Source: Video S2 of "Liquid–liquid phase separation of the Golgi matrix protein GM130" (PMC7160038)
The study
GM130 is an abundant, rod-like, coiled-coil Golgin of the cis Golgi. The authors ask how this protein behaves at high concentration, both when overexpressed in cells and as a purified protein in a test-tube assay.

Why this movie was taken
It is part of the purified-protein experiments; no cells are present. Human GM130 tagged with mEGFP and FLAG, made in Expi293F cells, is placed as a 5–10 µL drop on glass at 37 °C (20 mM HEPES/KOH pH 7.3, 140 mM KCl, 1 mM MgCl2, 1 mM DTT; no crowding agent; starting protein about 10–100 nM). As the drop evaporates with its edge pinned, outward flow is expected to carry protein toward the rim. Single-panel greyscale confocal movie of mEGFP fluorescence near the rim, focal plane 3 µm above the glass; brighter means more GM130. The rim is probably toward the right, but this is not labelled. 36 frames; the printed clock runs from 900.00 to 954.60 s, about 1.6 s per frame. Printed scale bar 3 µm.

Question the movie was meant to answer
How does the distribution of GM130 near the rim of the drop change, if at all, during evaporation, when, and where?

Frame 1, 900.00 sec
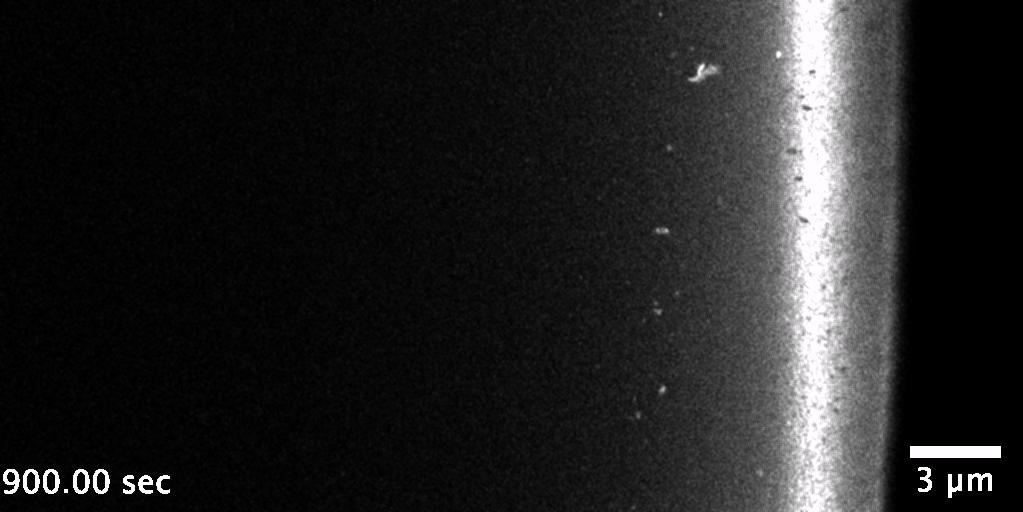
GM130 normally tethers vesicles and helps organise the cis Golgi, where its long coiled-coil rods project from the membrane into the cytoplasm. Here there is no membrane, no partner protein and no crowding agent, so anything the protein does beyond being carried by flow and diffusion must come from GM130 itself, its tags, the buffer or the drop's surfaces. Evaporation from a pinned edge should draw liquid outward and enrich GM130 at the rim, while also concentrating the salt. The experiment asks whether the protein simply stays a graded solution as it is enriched, or reorganises into condensed droplets, a gel or aggregates.

After 15 minutes, GM130 is already strongly enriched near the rim: mEGFP signal rises from almost nothing in the interior to a continuous band about 1.5–2 µm wide, running parallel to the outer boundary and a few micrometres inside it. The band is saturated, so its true concentration cannot be read, and it could partly reflect protein at the sloping air–liquid surface crossing the focal plane. Tiny dark pockets within it exclude GM130; their content is unknown. The irregular bright specks on the interior side are probably small aggregates. No round GM130 droplets are distinguishable yet, and the smooth inward gradient suggests mostly dispersed protein there.

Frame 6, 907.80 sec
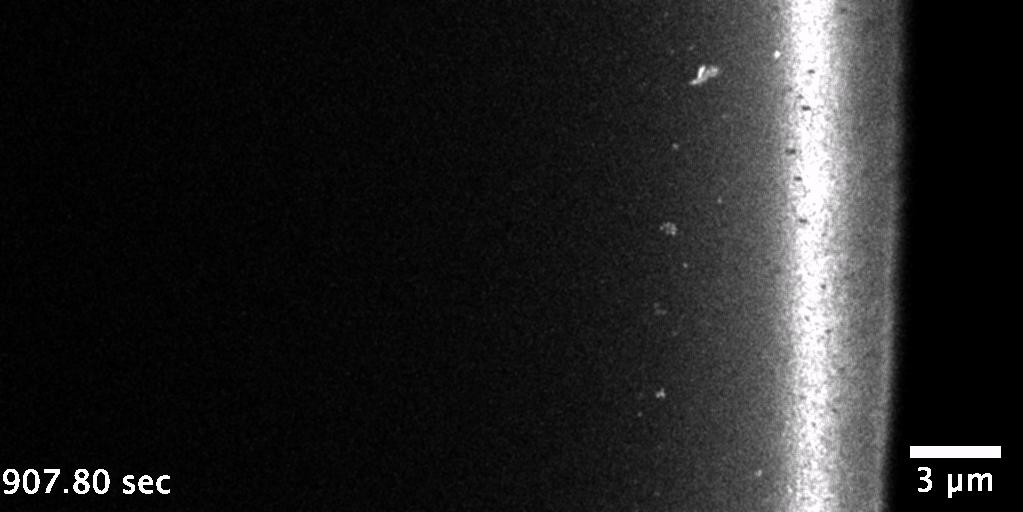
GM130 stays in the same overall arrangement over these 8 s: the saturated band keeps its width and position, the inward gradient is still smooth, and no round droplets have separated. Further enrichment inside the band would be hidden by saturation.

The lack of movement is informative. The dark pockets hold their places to within a few tens of nanometres, although objects this small, free in water, should diffuse micrometres in this time. They are probably trapped, either in a very viscous or gel-like protein layer or at the air–liquid surface; these frames cannot separate the two.

On the interior side, the large irregular aggregate barely moves and keeps its jagged outline, which argues against a fluid droplet. One smaller speck broadens into a granular cluster while shifting about 0.25 µm rimward, perhaps by gathering protein or by turning or rising into focus. Another also creeps rimward, but others do not, so a uniform outward flow is not evident.

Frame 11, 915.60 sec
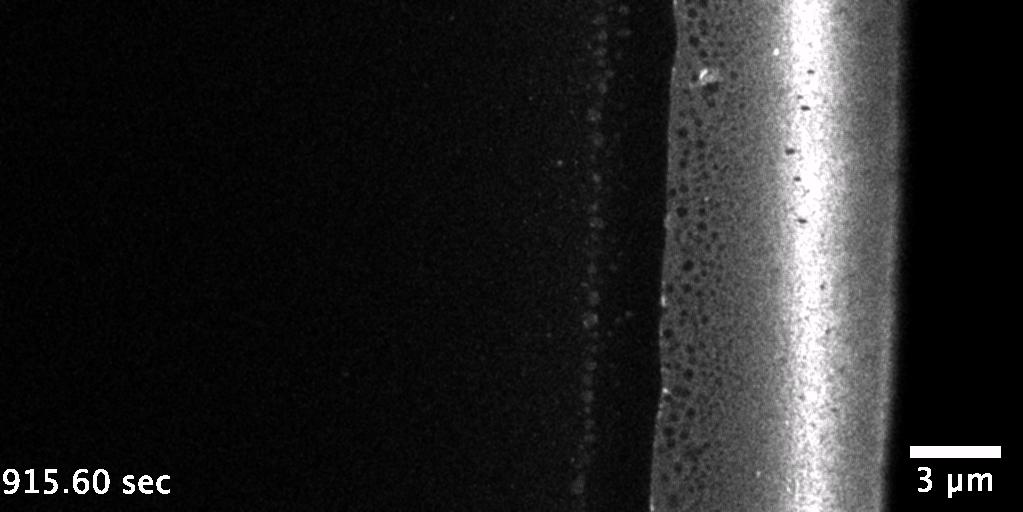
GM130 stops being a smooth gradient and demixes into protein-rich and protein-poor phases, probably because evaporation has pushed protein, salt or both past a threshold. By 910.92 s a thin depleted seam splits the gradient. After little change at 912.48 s, the split is dramatic by 914.04 s: on the rim side a continuous GM130-rich layer holds many round, protein-poor pockets, while small, faint, round GM130 droplets form on the interior side. This inversion fits the gradient: the majority phase is continuous on each side. By 915.60 s, a nearly clear zone about 2 µm wide separates the layer from a row of droplets, suggesting local protein depletion.

The layer looks liquid near its inner edge: bulges there vanish and the boundary smooths within 1.6 s, as surface tension would do, perhaps with droplet fusion. The largest pockets lie near that edge; those in the saturated band stay fixed, so fluidity there is unproven. The jagged aggregate persists inside the layer. Thin-film rupture or surface effects could contribute.

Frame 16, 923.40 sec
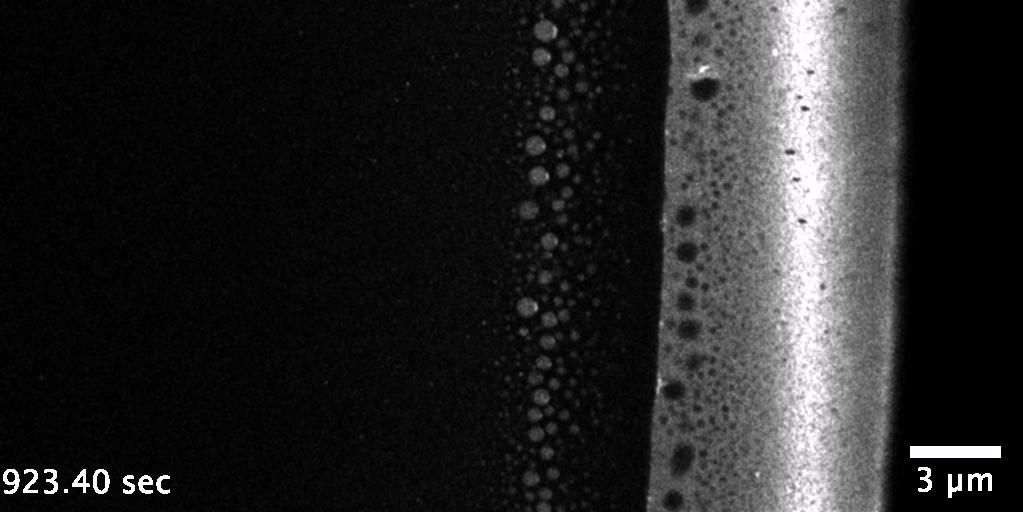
GM130's condensed phase is now growing and coarsening, and its droplets already fuse as liquids. By 918.72 s two neighbours of about 0.45 and 0.5 µm are replaced by one round droplet of 0.63 µm; by 921.84 s two more neighbouring pairs have each become one sphere, one pair of about 0.5 µm droplets giving 0.73 µm. Surface tension therefore rounds them within 1.6 s. The droplets also brighten, and many smaller ones appear around and behind them, so new protein is condensing and fusion alone cannot explain the increase.

The large droplet made by 918.72 s moves inward at roughly 0.3 µm/s with little sideways wander. This steady drift runs against the expected rimward flow. A surface-tension-driven return flow or a falling air–liquid surface carrying droplets is possible; neither is shown.

Inside the GM130-rich layer, the protein-poor pockets near the inner edge become fewer and larger, reaching about 0.8 µm, including one beside the aggregate. Pocket fusion, ripening or both would do this, and it supports a mobile, liquid-like layer there. Deeper pockets stay small, and those in the bright band still do not move; nothing here shows whether viscous protein or a surface holds them. The layer's edge barely shifts, and a narrow strip beside it stays nearly free of droplets, consistent with local depletion.

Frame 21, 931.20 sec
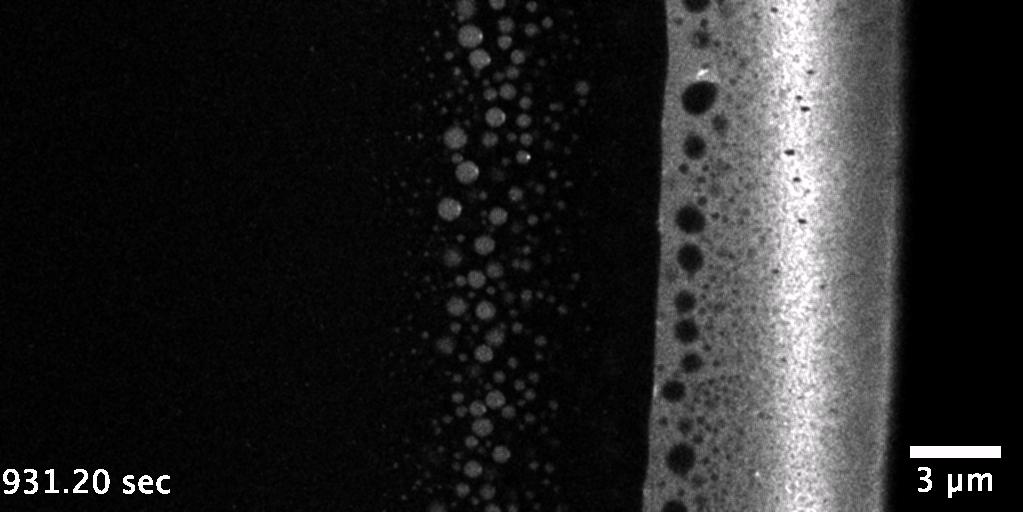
GM130 droplets are now being carried inward as a population while the condensed phase keeps coarsening. Leading droplets travel about 2.4–2.6 µm (roughly 0.3 µm/s), a rimward one with a bright spot moves at about half that speed, and another near the rim side stays put. This speed gradient stretches the droplet zone and helps widen the clear strip beside the layer; tiny droplets ahead of the leaders suggest that condensation may also be spreading inward. Fusion continues: two neighbours become one round droplet by 924.96 s. The largest droplets barely grow, while intermediate ones become commoner.

Many large droplets carry a bright spot, nearly always on the rimward pole, the trailing side as they drift. Denser aggregates swept to the rear could do this, but so shared an orientation could also be optical, from light of the bright layer.

Inside the GM130-rich layer, the pocket beside the aggregate enlarges to about 1.2 µm and becomes oval after 928.08 s. Another elongates by 929.64 s, then becomes rounder, as expected for pocket fusion in a liquid, though no merger is resolved. The bright band creeps about 0.3 µm inward and saturates less while the dark pockets within it stay fixed, so band and pockets are not one moving body. A sloping air–liquid surface slowly falling through the imaged plane would fit.

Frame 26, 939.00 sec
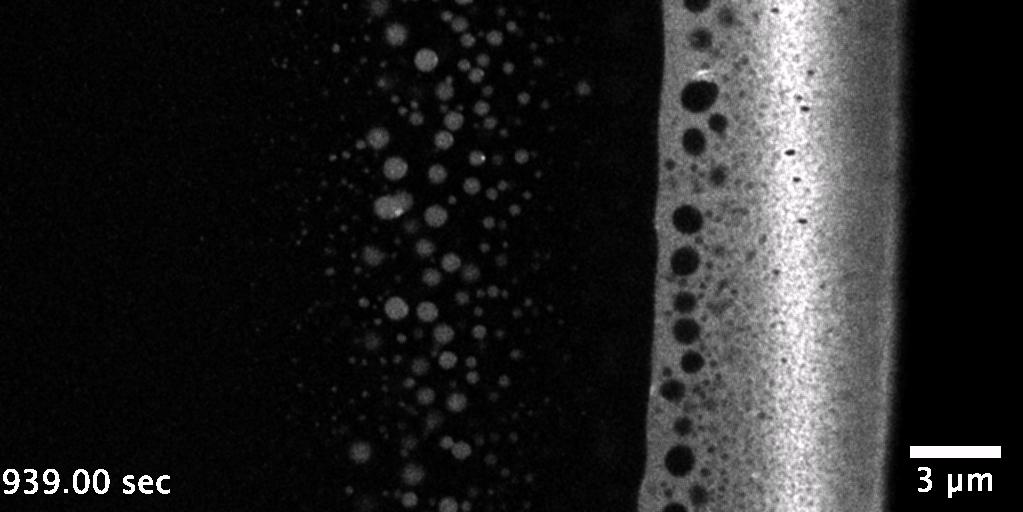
GM130 droplets keep moving inward while dispersing through a widening suspension. Leaders cover about 1.9–2.5 µm (0.25–0.3 µm/s), the droplet with the bright spot covers about 1.5 µm, and the rimward droplet still holds its place, so the speed gradient persists and gaps open between droplets. One large droplet blurs and dims by 934.32 s, then brightens again by 935.88 s, suggesting that it drifts through the focal plane in free liquid rather than sticking to the glass. The number of droplets in focus stays near 200, so the crowd thins mainly because its zone stretches. Scattered tiny droplets now reach several micrometres ahead of the leaders.

Fusion goes on: two adjacent droplets of about 0.5 and 0.4 µm are replaced by one round 0.6 µm droplet by 932.76 s. At 939.00 s a leading droplet joins or overlaps a neighbour as an elongated pair, its bright spot between them. This may be another fusion, but it has not rounded up.

In the GM130-rich layer, a pocket beside the large oval one becomes distinct and round, while fine pockets near the inner edge thin out, consistent with continued coarsening. The bright band, now largely below saturation, shifts slightly farther inward, while the pockets in it stay fixed.

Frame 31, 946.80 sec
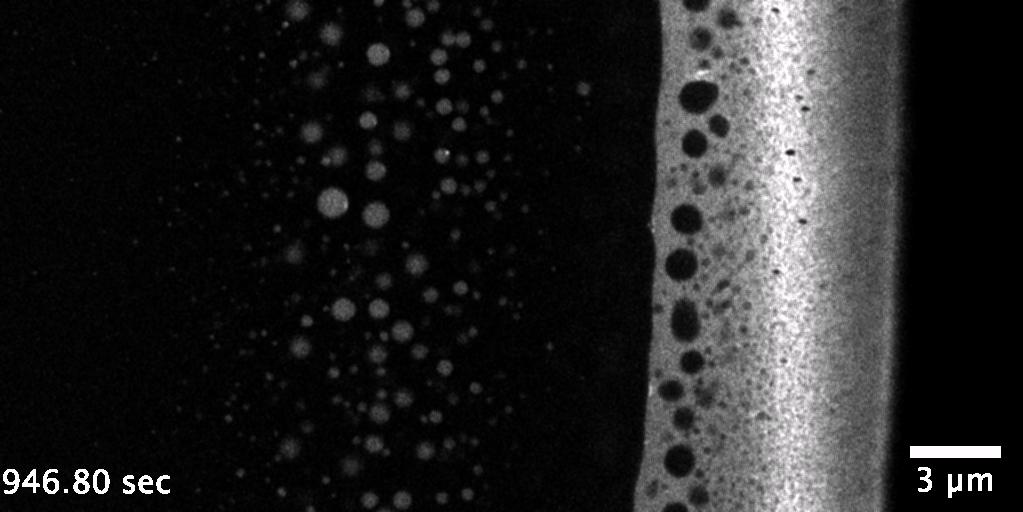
GM130 droplets keep fusing as liquids: the elongated pair at 939.00 s is a single sphere about 0.92 µm across by 940.56 s, roughly what combining the two volumes predicts. This settles the earlier doubt about overlap; surface tension has rounded the droplet within 1.6 s. Its bright spot returns to the rimward edge, which fits a denser aggregate that does not mix, but also the orientation other droplets shared. Between 943.68 and 945.24 s, two neighbours nearer the rim are replaced by one larger droplet, probably another fusion.

The rim layer shows matching behaviour. Two adjacent protein-poor pockets, separate at 945.24 s, become one elongated pocket by 946.80 s, the clearest pocket merger so far and good evidence that the protein between them flows. Pockets in the bright band stay fixed. The band itself, now mostly unsaturated, dims on its rimward side and brightens inward, so its GM130 signal is shifting rather than simply building up.

Leading droplets still move inward, slightly more slowly (about 1.6–2.1 µm, 0.2–0.27 µm/s), while the rimward one stays put. The weakening drift may reflect a fading flow. The population is sparser mainly because the zone widens, from about 4.5 to 6 µm for the resolved droplets; their number does not fall.

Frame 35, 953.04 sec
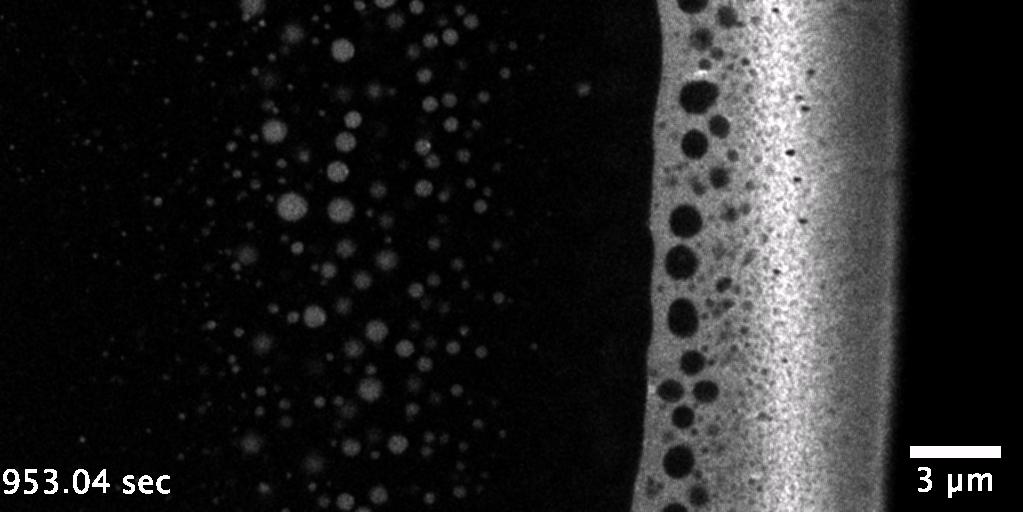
GM130 droplets stay liquid and mobile while the rim layer relaxes more slowly. The large sphere formed by fusion stays round and moves inward about 1.4 µm (0.22 µm/s), its edge spot no longer visible from 949.92 s. Other leaders now make only 0.15–0.2 µm/s, so the drift keeps fading, and it still falls to about 0.1 µm/s for the droplet with the bright spot and to zero for the rimward one. Some droplets sharpen while others dim, so vertical drift explains part of the apparent change. Tiny droplets now appear several micrometres ahead of the leaders, farther than that drift would carry them. Condensation is probably spreading inward, unless they are rising into focus.

In the GM130-rich layer, the merged pocket becomes rounder but is still oval after 6 s, whereas the fused droplet rounded within 1.6 s. The layer may be more viscous, or the pocket confined by a surface. Irregular small pockets near the inner edge give way to one round pocket by 951.48 s, probably by fusion. Pockets in the bright band, which is no longer saturated over most of its width, remain fixed. That band now lies about 1 µm inward of where it was at 900 s, although these pockets have not moved.

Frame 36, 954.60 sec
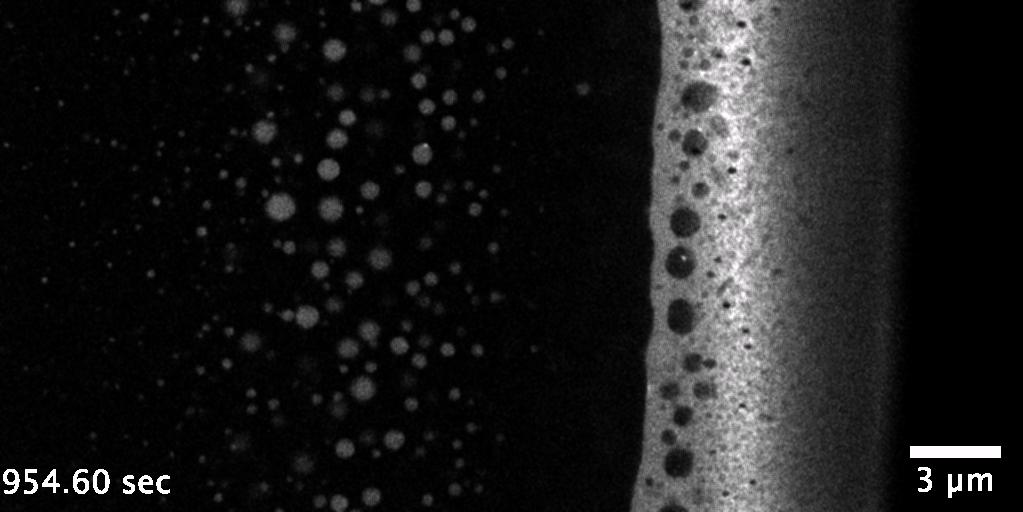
GM130's rim layer appears abruptly different within 1.6 s, but more likely because a different height of the layer is being sectioned than because of new phase behaviour. The brightest band sits about 1.5 µm farther inward, the rimward side dims to about a third, the bright aggregate beside the oval pocket vanishes, and a different set of tiny dark pockets appears. Yet the layer's inner edge and the large pockets keep their places, the pockets only turning hazy, as sections nearer their caps would. The droplets outside the layer keep their size and average brightness, which argues against a large shift of the whole focus. A local fall or tilt of the air–liquid surface over the layer fits better, and would continue the band's slow inward creep, though it is not shown directly. That fits a band tied to the sloping surface, and weakens the idea that its fixed pockets show denser, more viscous protein.

The droplets carry on as a liquid phase: the largest moves inward about 0.4 µm, and the droplet with the bright spot and its small neighbour (about 0.5 µm each) become one round droplet of 0.65 µm, probably by fusion. The spot now sits elsewhere on its edge, as a carried particle would. Demixed GM130 droplets and the rim layer thus still coexist at the end, with no sign of redissolving.

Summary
GM130 is a rod-like Golgin that normally works on cis-Golgi membranes. Here it is concentrated without membranes, partner proteins or crowding agent. By 900 s it is already enriched near the rim as a smooth gradient, probably by evaporation-driven flow, and it stays that way through 907.80 s. A depleted seam appears by 910.92 s, and by 914.04 s GM130 has demixed. Toward the rim it forms a continuous protein-rich layer enclosing protein-poor pockets. Farther inward, round GM130 droplets form in a dilute phase, separated from the layer by a nearly clear zone.

The droplets then brighten, grow and drift inward, the leaders at about 0.3 µm/s at first and 0.15–0.22 µm/s by 953 s, while pockets in the layer coarsen. Droplet fusions recur from 918.72 s onward, each rounded within 1.6 s, and two pockets merge by 946.80 s, so both structures behave as liquids, at least near the layer's inner edge. The bright band creeps about 1 µm inward past its own fixed pockets, then jumps 1.5 µm in the last frame while the droplets look unchanged. A falling air–liquid surface over the layer is the likeliest reason.

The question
Clearly for when, where and in what form; only partly for why. GM130 changes from a rim-side gradient (900.00, 907.80 s) into coexisting dense and dilute phases between 910.92 and 914.04 s. The continuous layer occupies roughly the outer 7–8 µm, and the first droplets form about 10 µm from the outer boundary (915.60 s). Droplets later extend beyond 20 µm (946.80, 954.60 s). Growth, rounding and fusion (918.72–954.60 s) support liquid–liquid phase separation.

The movie does not give the threshold concentration, because the band is saturated when demixing begins and salt rises too. It also cannot exclude contributions from the tags or interfaces, and the rim's direction is inferred.

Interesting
First, GM130 shows inverted phase geometry: pockets in a continuous layer on one side, droplets on the other. Local composition probably decides which phase is continuous (fairly confident). Bulk samples at calibrated protein and salt concentrations, with an mEGFP–FLAG control, could map this.

Second, droplets move inward, against the expected flow, fastest far from the layer, and they slow with time. The drift is certain, its cause is not. In other evaporating drops, surface-tension gradients drive inward flow near the air–liquid surface above outward flow below (PMC9536018). Inert beads at several heights, with evaporation halted by humidity or oil, would test this here.

Third, bright spots sit almost always on the rimward, trailing pole of large droplets until about 936 s and become rarer and less aligned later. They may be solid-like aggregates swept to the rear, or partly an optical effect of the bright layer (undecided). One spot that persists and changes position as its droplet fuses, and the jagged clump in the layer, are better candidates for real aggregates. If GM130 can take both states, its material properties at the Golgi might need control, which is speculative. FRAP of spots and droplets, electron microscopy, and centrifuging the protein beforehand would show whether the spots are solid.

